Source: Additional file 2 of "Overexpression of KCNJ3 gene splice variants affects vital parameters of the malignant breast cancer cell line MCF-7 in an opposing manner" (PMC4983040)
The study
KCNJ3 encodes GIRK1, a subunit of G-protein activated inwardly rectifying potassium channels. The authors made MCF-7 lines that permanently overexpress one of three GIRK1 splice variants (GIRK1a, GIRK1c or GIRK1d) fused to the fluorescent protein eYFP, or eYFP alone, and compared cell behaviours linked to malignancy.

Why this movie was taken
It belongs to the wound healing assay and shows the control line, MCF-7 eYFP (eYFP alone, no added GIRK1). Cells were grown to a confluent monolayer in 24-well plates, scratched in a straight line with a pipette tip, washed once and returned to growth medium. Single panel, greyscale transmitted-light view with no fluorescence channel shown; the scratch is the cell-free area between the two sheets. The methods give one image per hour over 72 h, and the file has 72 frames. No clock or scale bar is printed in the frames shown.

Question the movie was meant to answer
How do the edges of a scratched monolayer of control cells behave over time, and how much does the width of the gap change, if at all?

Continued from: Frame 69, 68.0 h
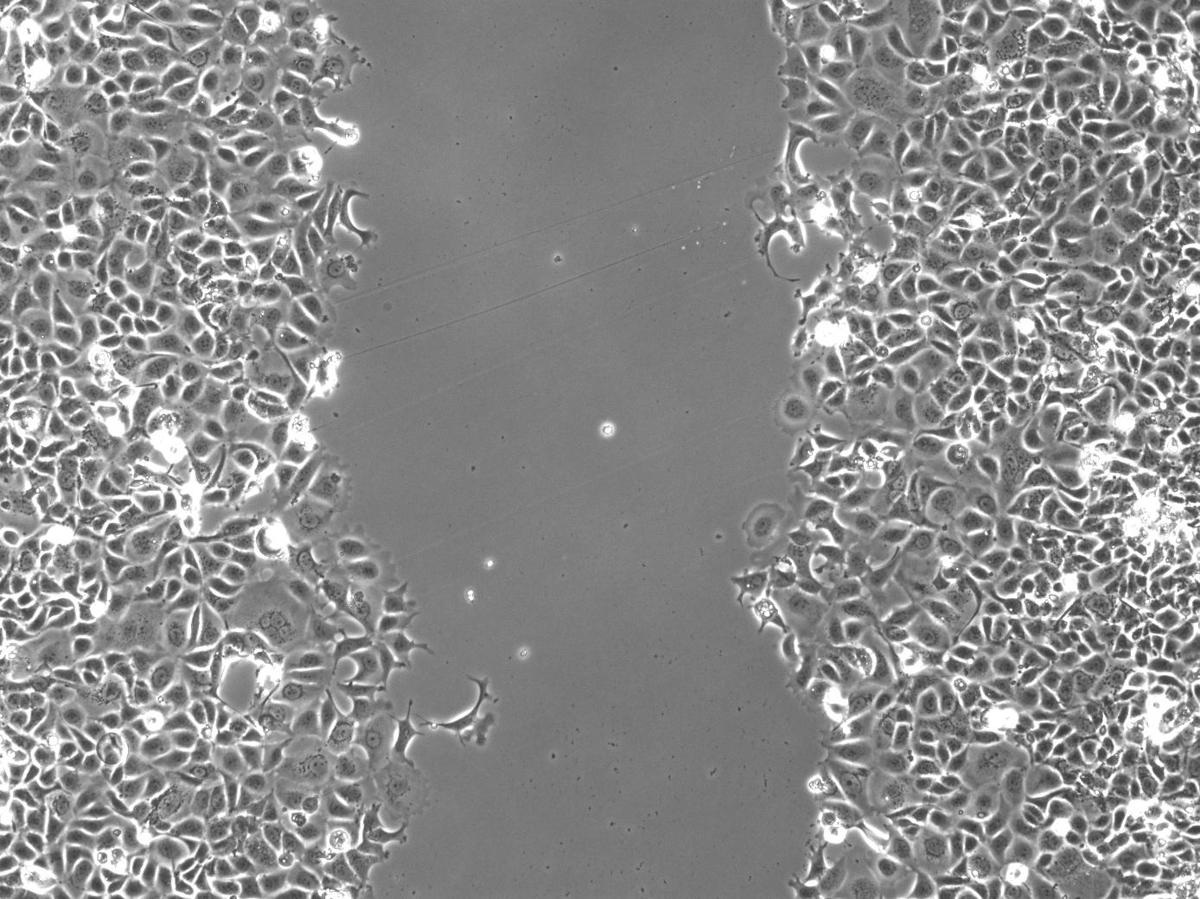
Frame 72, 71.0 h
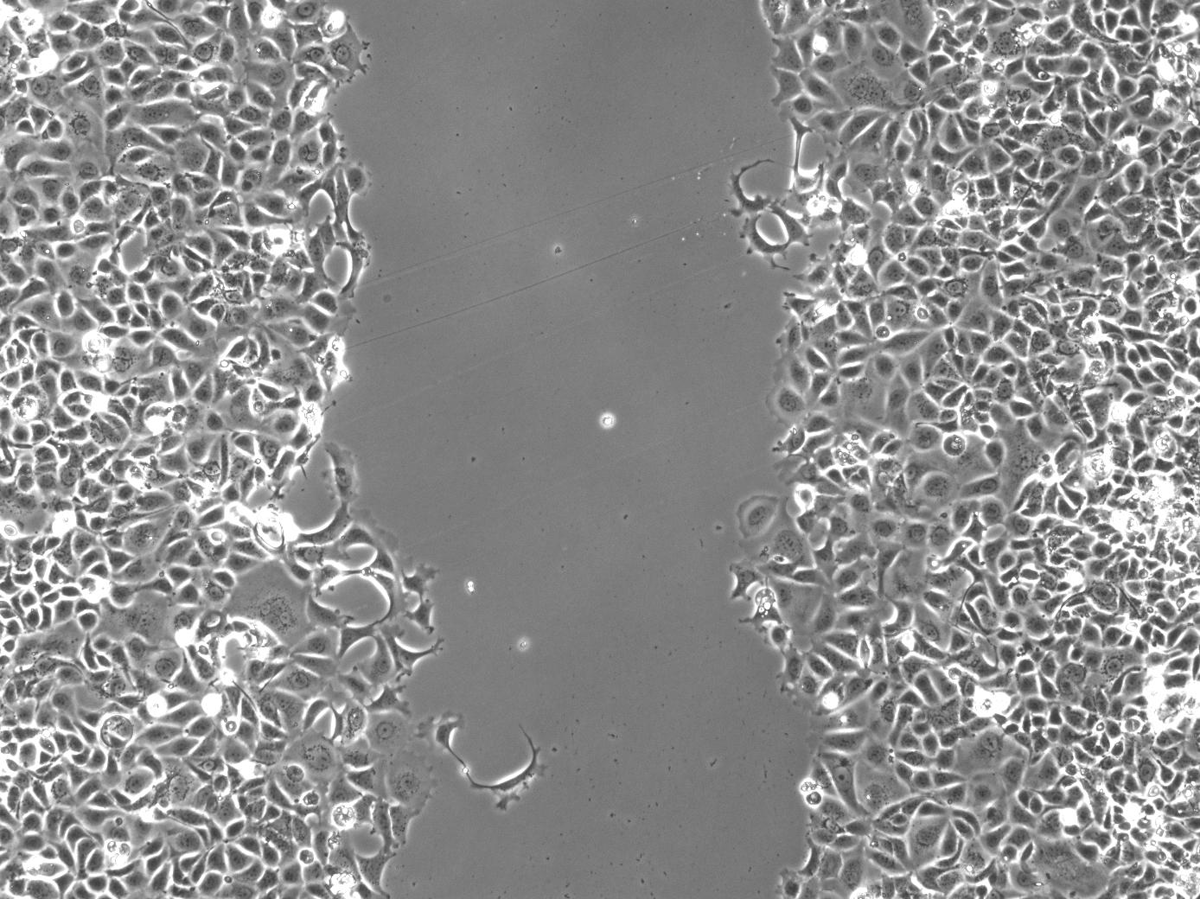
The wound is still open at the end of the recording. Control MCF-7 cells have closed just over 60% of it, including about 6% of the remaining gap in these three hours, by slow, cohesive spreading.

The left bulge's tip group, only tethered at 68 h, stretches outward and draws the spiky cell away from the margin with it, so that at 69-70 h only the tip of the spiky cell touches the flat cell behind. By 71 h this small, linked group has stretched into an arch facing open substrate, with its rear cell turning and spreading a thin rim almost back to the margin. Earlier cases suggest recapture, but that is not shown.

Behind the bulge, openings enlarge and edge cells bow into arches. The gap higher up opens into the wound as its outer strip loses its upper hold between 70 and 71 h, so strain there outruns followers. The smooth-rimmed deep hole shrinks as neighbours fill it. On the right, the curved leader becomes a ring of cells with a long arm, while the upper rimmed cell settles into the front.

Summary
MCF-7 eYFP cells close the wound as two cohesive epithelial sheets, probably by crawling and spreading while junctions hold neighbours together. At 0 h the margins are ragged, with few lamellipodia. By 7-8 h a flat cell with a broad lamellipodium bridges the deep left notch, and through 25 h both fronts creep inward and straighten, with only occasional arched leaders from about 14 h. From about 28-32 h broader bulges form, and from 33 h spiky leaders strain the sheet more, opening holes that peak around 36-42 h. Followers then fill them while the advance briefly slows (40-44 h); a second wave of openings runs from about 60 h to the end. Leaders that detach around 38 h and 61 h gain little ground and are recaptured. A third group hangs by bare contact from 69 h, and its fate is not shown.

Division probably contributes: a lone cell in the gap rounds by 48 h, becomes a pair by 49 h, and the sheet reaches its daughters by about 57 h. Similar rounding and pairing occurs near the right front, although some bright bodies persist too long for typical mitosis or are recoiling cells. By 71 h the wound remains open, with arches and openings at both margins.

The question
Both edges advance slowly and about equally fast, without an obvious lag, and the wound does not close. The cell-free area falls from about 84% of the field at 0 h to 59-60% at 32 h, 48% at 48 h, 38% at 60 h and 31% at 71 h. That is 62-64% closure at a nearly constant absolute rate of about 0.75% of the field per hour, with a pause at 40-44 h (about 0.45), the fastest advance at 52-56 h (about 0.95) and a slightly slower end (about 0.6); the five frames above show it.

The movie answers the question clearly for this field, but it is one field with irregular edges. It cannot separate migration from proliferation, give a physical speed without a scale, or show any effect of GIRK1.

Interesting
1. Cells without followers remain active but hardly travel: the lone cell shifts by only a fraction of its length in 44 h, then divides nearly in place, and two detached groups are overtaken. In the study's sparse-culture movie of the same line, the five tracked cells also end close to where they began. Contact with the sheet may sustain polarity. The pattern is fairly secure, though from few cases; the cause is a guess. Track sparse cells and edge cells, with and without E-cadherin blockade.

2. Leaders form arches and openings in two waves, around 30-42 h and again from 60 h, with fewer between. Their pull may outpace follower spreading until followers catch up, or junctions may weaken for a time, although cell health could contribute. I am fairly sure of the pattern in this field, unsure of the cause. Combine traction-force microscopy with E-cadherin and myosin imaging, and check whether the waves recur in other wells.

3. Very large, flat cells sit amid smaller neighbours, one hardly moving from 48 to 56 h. They could be polyploid, senescent or simply spread under low crowding. Their presence is clear, their identity unknown. Stain DNA and senescence markers, and track their lineage and movement.

